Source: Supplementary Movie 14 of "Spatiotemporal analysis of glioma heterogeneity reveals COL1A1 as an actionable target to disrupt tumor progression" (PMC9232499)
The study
The authors examine how cells are arranged and how they move inside high grade gliomas, using mouse tumour models, human tumour sections, brain slice explants and imaging in living mice.

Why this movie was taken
It is part of the in vivo imaging, done to complement films of brain slice explants. Mouse NPA glioma cells (NRAS-G12V, with p53 and Atrx knocked down) expressing GFP (green) were implanted 0.8 mm deep in the cortex of mT/mG mice, whose own cells carry membrane tdTomato (red, normal brain tissue). No other treatment is stated. The tumour was filmed through a glass cranial window by two-photon microscopy, about one to two weeks after implantation. This is a single view of the tumour core, at one imaging plane 120 µm below the brain surface. Images were taken every 5 min; the file has 77 frames and no printed clock, so total duration is not certain (the paper gives 8-12 h for such sessions). Scale bar 100 µm.

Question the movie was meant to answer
How do glioma cells in the tumour core move in the living brain, in what directions and at what speeds, and does this differ between regions of the field?

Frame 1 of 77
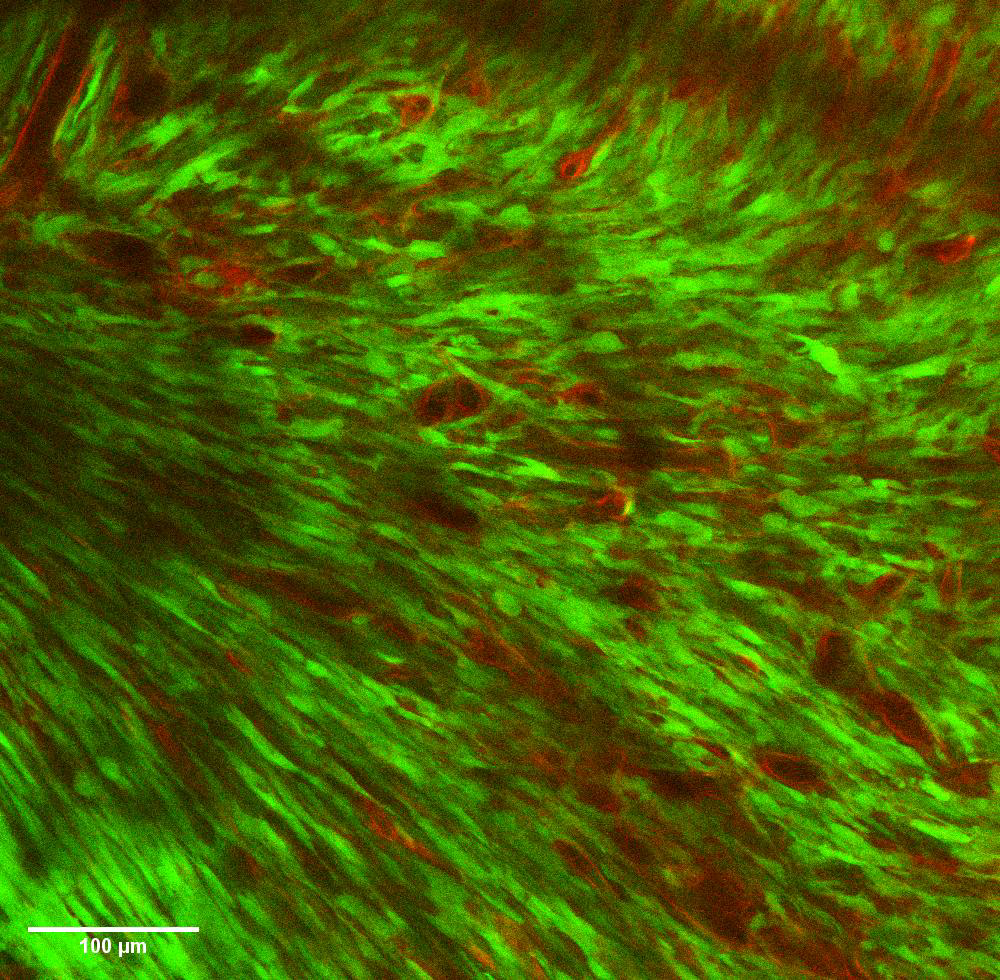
This is a living glioma core in which tumour cells have largely replaced cortex. NPA cells carry GFP, and NRAS-G12V drives growth and survival signalling while knockdown of p53 and Atrx weakens cell-cycle checkpoints and genome maintenance. Host membranes carry tdTomato, so they mark what the mouse contributes: vessel walls, and probably also glia, immune cells or perivascular cells. Glioma cells generally move by extending a leading process, gripping neighbours or matrix and pulling the cell body forward with actomyosin. When packed this tightly, they may also align and move as streams. The time-lapse will test whether these cells travel, which way, how fast, and whether regions differ.

At the start, the tumour is already strongly patterned. In the enlarged region, spindle-shaped cells, many roughly 30–50 µm long, lie nearly parallel in bundles, and their shared axis turns gradually toward the neighbouring tissue. Elsewhere the cells are shorter, some rounded, and less uniformly aligned. Dark spaces lined by tdTomato are probably perfused vessel lumens, and glioma cells pack closely around them; slender host cells also lie along the bundles. Alignment gives an axis but not a direction: cells could flow one way, pass in opposite directions, or stay put.

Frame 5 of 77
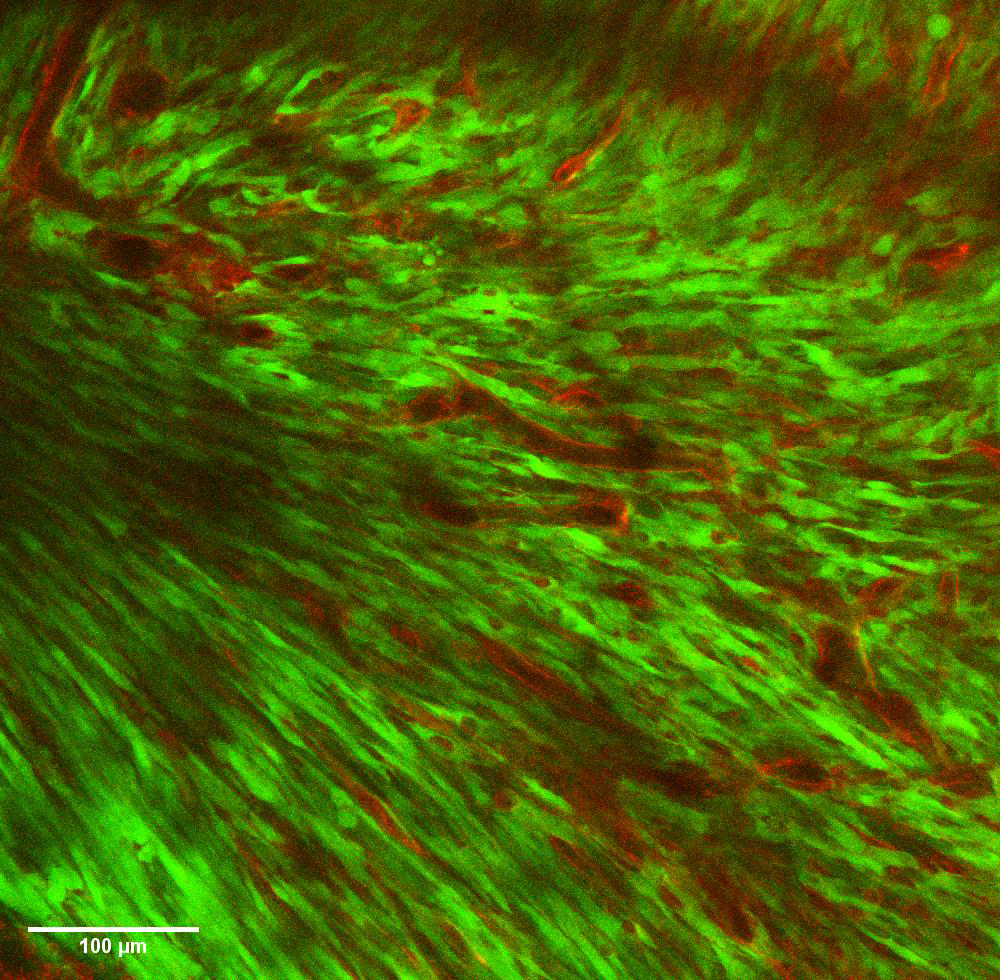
Over these roughly 20 minutes the tumour keeps its architecture, while the dense bundle seems to slip a few micrometres along its own axis, away from the branching vessels. The bright spindle cell near a vessel in the less aligned zone changes by only a few micrometres. Aligned cells gliding together could produce the slip, but tilted cells crossing a moving image plane would look the same, so it is not yet a flow.

The host vasculature is now easier to read. Separate tdTomato-lined openings join into branching tubes, supporting the earlier vessel interpretation. This happens within minutes at several places, far too fast for vessel growth; a slight depth shift probably brings more of each vessel into the plane, so GFP cells that appear or vanish are not evidence of migration.

A small cluster of round GFP bodies appears among the less aligned cells, perhaps fragments of a dying cell. Beside a slender host structure in the bundle, one GFP body becomes lobed and within about 10 minutes shows as two touching rounded cells, each roughly 10 µm across. That sequence looks like a cell pinching in two, but two stacked cells brought into view by the depth shift would match it, so a division is possible rather than shown.

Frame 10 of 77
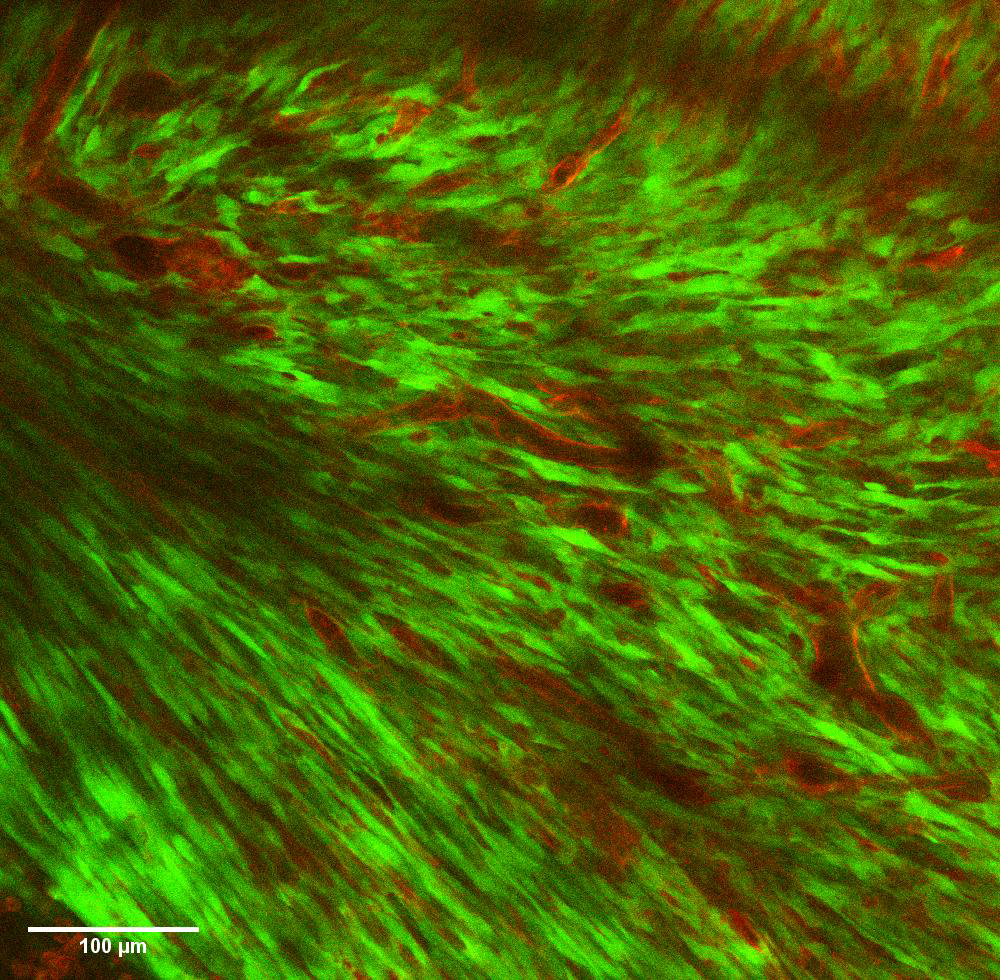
The edge of the tumour draws back from the corner beside the brightest bundle during these 25 minutes, leaving a dark, cell-poor space where round tdTomato host cells, possibly immune or blood cells, come into view. The edge recedes by roughly 15–20 µm, far more than the 2–3 µm by which the dense bundle slips along its axis. A sloping tumour surface cut at a new depth would give this mismatch, so it shows neither tumour retreat nor infiltration.

The slip in the bundle is not clearly a flow of glioma cells either, because slender host structures among the spindles appear displaced the same way and by more. Branching host vessels elsewhere stay fixed and provide internal landmarks. Against them, the bright spindle cell below the central vessels shifts by no more than a few micrometres, so at least this cell is slow or paused.

Of the two touching rounded cells, one is soon lost among the spindles while the other stays round for about 20 minutes and then fades, so a division is neither confirmed nor excluded. Other rounded GFP bodies and the small cluster among the less aligned cells also fade, which with a shifting plane does not show clearance of dying cells.

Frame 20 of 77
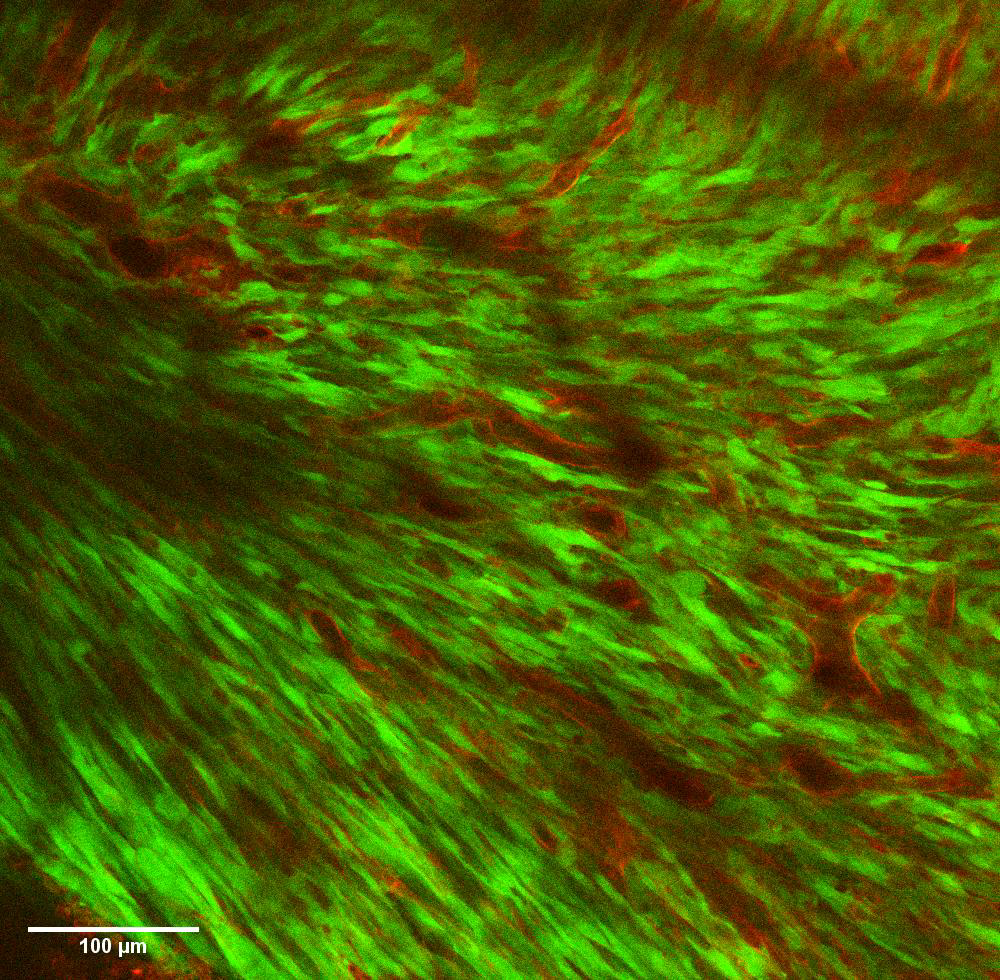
The aligned streams persist over these 50 minutes, and the bundle now moves unevenly: the strip of glioma cells along the tumour edge slides about 5–7 µm/h along the shared axis, away from the branching vessels, while spindles beside the bundle's small vessel and cells around the central vessels barely move. The movement falls off across the bundle from edge to interior, as expected if the edge strip slips past its neighbours. Crawling of aligned cells could do this, but host membranes are too sparse there to exclude a drift of that edge as a whole. The edge also continues to draw back, by roughly 20 µm, probably with a further change in depth.

The bright spindle cell below the central vessels shifts its brightest part by only 4–5 µm and lengthens, while the adjacent vessel stays put. That is about 5 µm/h at most, so the cell is slow or anchored.

A rounded GFP cell, about 15–20 µm across, becomes visible among the spindles of the brightest bundle and stays almost in place for roughly 25 minutes. It is probably a mitotic cell that has released its elongated grip, but a cell seen end-on or one dying would look similar, and no daughters have appeared. The round host cells in the adjacent corner become less distinct; with the plane shifting, this does not establish that they left.

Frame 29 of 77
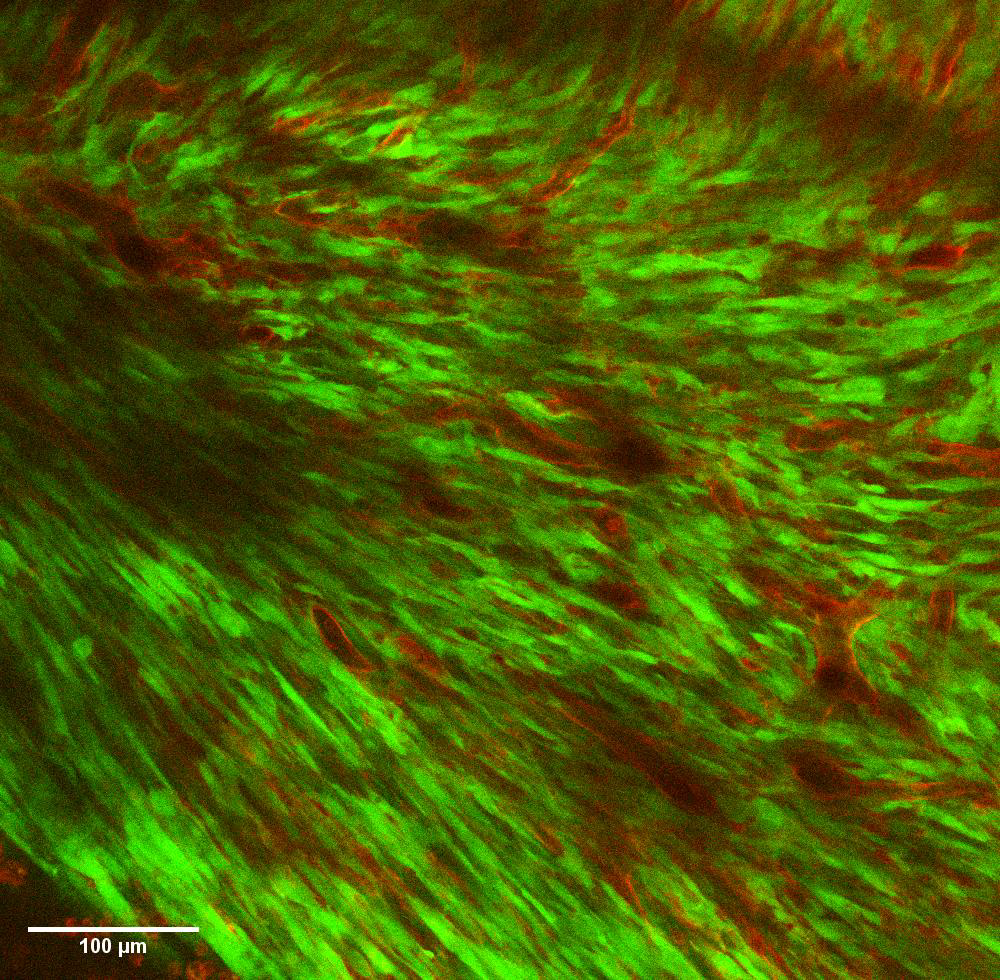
Over these 45 minutes the dense bundle remains aligned but moves at different rates across its width. A cell near the small vessel, and a thin spindle further along, keep almost the same distance from that vessel wall. Cells in the strip by the tumour edge still slide about 7 µm/h along the axis, away from the branching vessels. The thin spindle appears narrower and longer, roughly 50 µm, perhaps by extending along its neighbours, though the vessel outline sharpens too, so part of this may be a different depth slice.

The rounded GFP cell travels with that edge strip, about 6–7 µm in all, and stays round with no daughters, giving at least an hour in that state. Its passive-looking drift with its neighbours suggests that the strip shifts as a unit. The long rounding weakens the mitosis reading: ordinary mitotic rounding is often shorter, so a delayed division, a non-migrating cell or a spindle seen end-on is at least as likely.

Below the central vessels the bright spindle dims where it lies, with no sign of travel. Next to it a second rounded GFP cell comes into view with a dark, slit-like gap about 10 µm long across its middle. Aligned chromosomes excluding GFP would look like this, but so would a vacuole or a trapped host process.

Round host cells become distinct again beside the brightest bundle, consistent with their earlier fading being depth shift rather than departure.

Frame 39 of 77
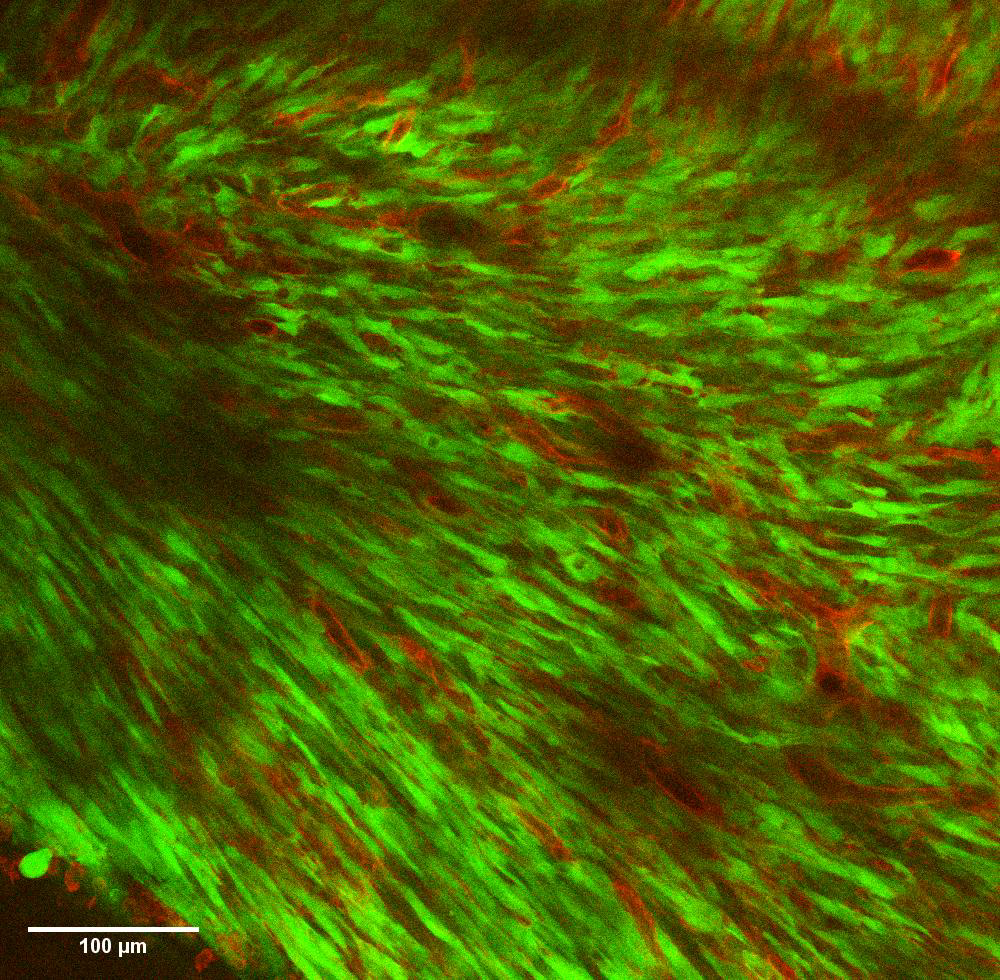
The dense bundle still behaves as an aligned population with little net transport. A thin spindle near the small vessel keeps its place to within a few micrometres for the whole 50 minutes, dimming only slightly at the end, so at least this cell is not travelling. The vessel narrows from an open oval to a slit, so the plane is probably still shifting in depth, and the turnover of bright cells around it cannot be read as flow. Nearer the tumour edge any movement is at most about 5 µm/h along the axis, no longer clearly faster than the rest.

The rounded cell among the spindles fades within about 15 minutes without visible daughters, so the division question stays open. In the less aligned zone, the second rounded GFP cell stays in place near the central host structures throughout. Its dark slit persists for most of this time and then becomes a round hole, without separating into two. An arrested division remains possible, but a vacuole or engulfed host material now fits at least as well.

A bright, teardrop-shaped GFP cell, roughly 20 µm long, appears between the last few frames among the round host cells in the corner space. It may have detached from the tumour margin, or be a host phagocyte carrying tumour GFP. Its sudden appearance gives no path, so escape is not shown.

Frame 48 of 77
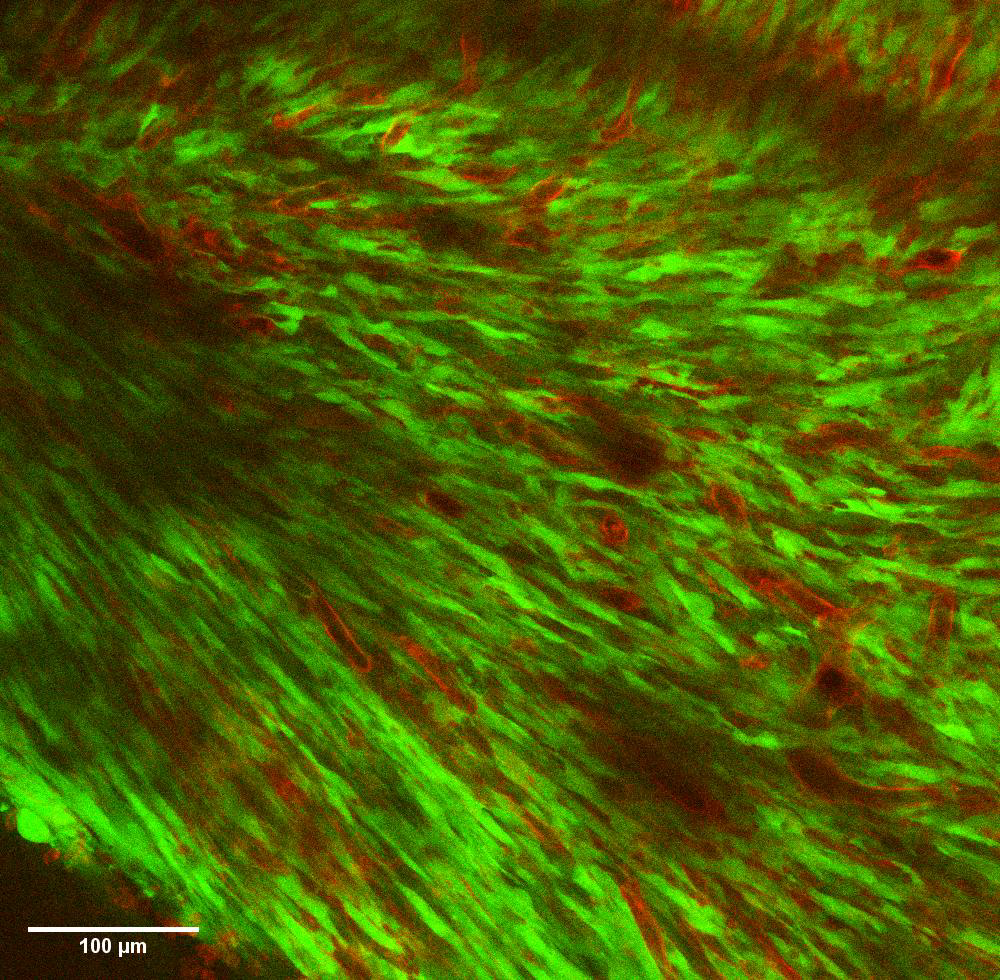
The GFP cell in the corner space moves toward the tumour margin, not away from it, which argues against escape, at least over this interval. It starts as a free teardrop among the round host cells, lies against the margin within about 10 minutes, and is then a round body about 20 µm across pressed into it. If it is the same cell throughout (its outline briefly merges with its neighbours), it covers roughly 20 µm in 45 minutes while the small vessel in the dense bundle holds position. That could be adhesion and crawling of a tumour cell or GFP-laden phagocyte, though local tissue shift or depth change could contribute.

The dense bundle keeps its axis, and spindles beside the small vessel show no net displacement. Bright spindles come and go without a flow that can be followed.

In the less aligned zone, the rounded cell with the dark centre stays in place for almost the whole interval and does not divide. TdTomato membrane becomes visible inside its hole, so the cell probably surrounds a thin host process or has taken up host material; a dividing cell is now the weaker explanation. Nearby, a tdTomato-lined opening becomes a compact ring with signal inside, probably a vessel cut at another depth or containing a host cell.

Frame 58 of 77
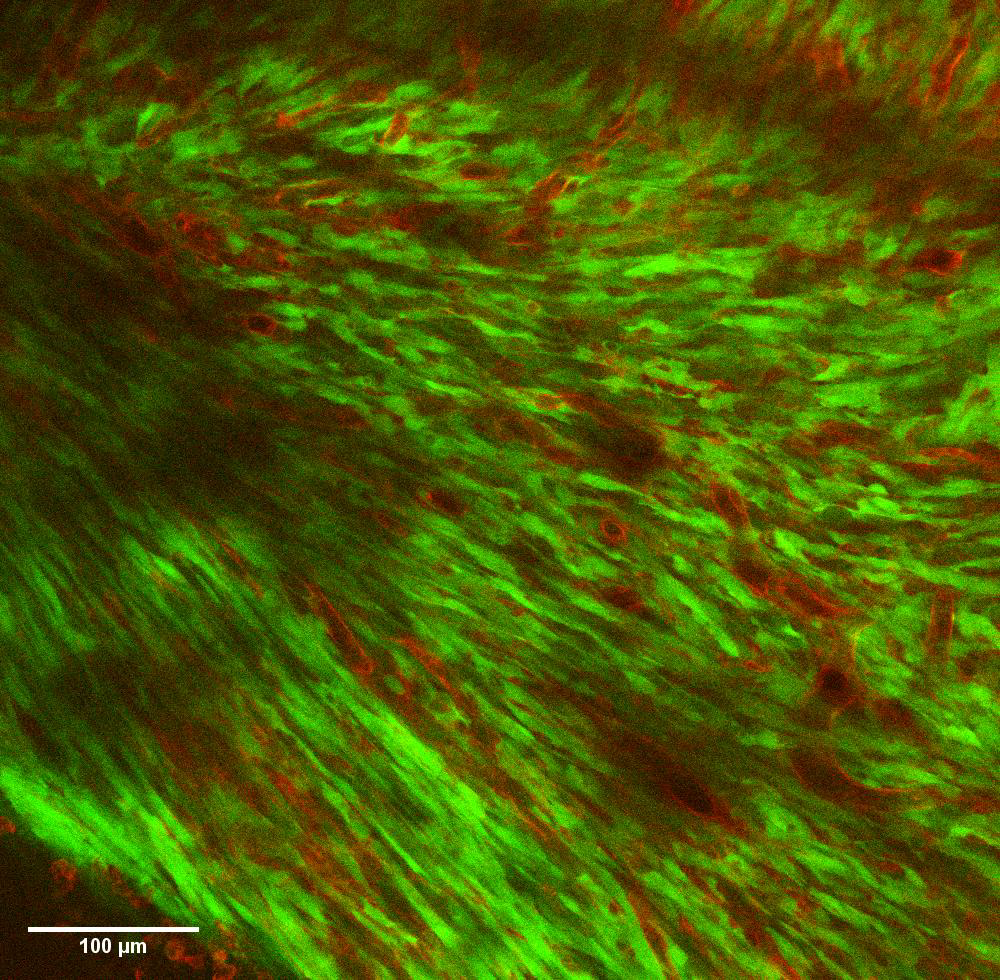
The tumour and the space beside it behave differently: glioma cells in the dense bundle stay locked to their shared axis, while the round host cells in the adjacent corner change arrangement from one image to the next. These tdTomato cells, each roughly 10–15 µm across, are probably loosely attached leukocytes or blood cells crawling or drifting in fluid. I cannot link them reliably, so no speed follows. The space they occupy is now at its widest. Over these 50 minutes the bundle's small vessel holds its place, and the spindles beside it still show no traceable net flow.

The round GFP cell keeps moving along the margin, about 7 µm in 10 minutes and further than the glioma edge next to it, then disappears between neighbouring images. A cell gliding over the tumour surface would fit, and it may then have flattened or left the plane, so its earlier inward movement does not establish entry.

In the less aligned zone, the compact host ring loses its internal signal and shows a dark lumen. That favours a vessel in cross-section, whose earlier contents were a passing cell or wall caught at another depth.

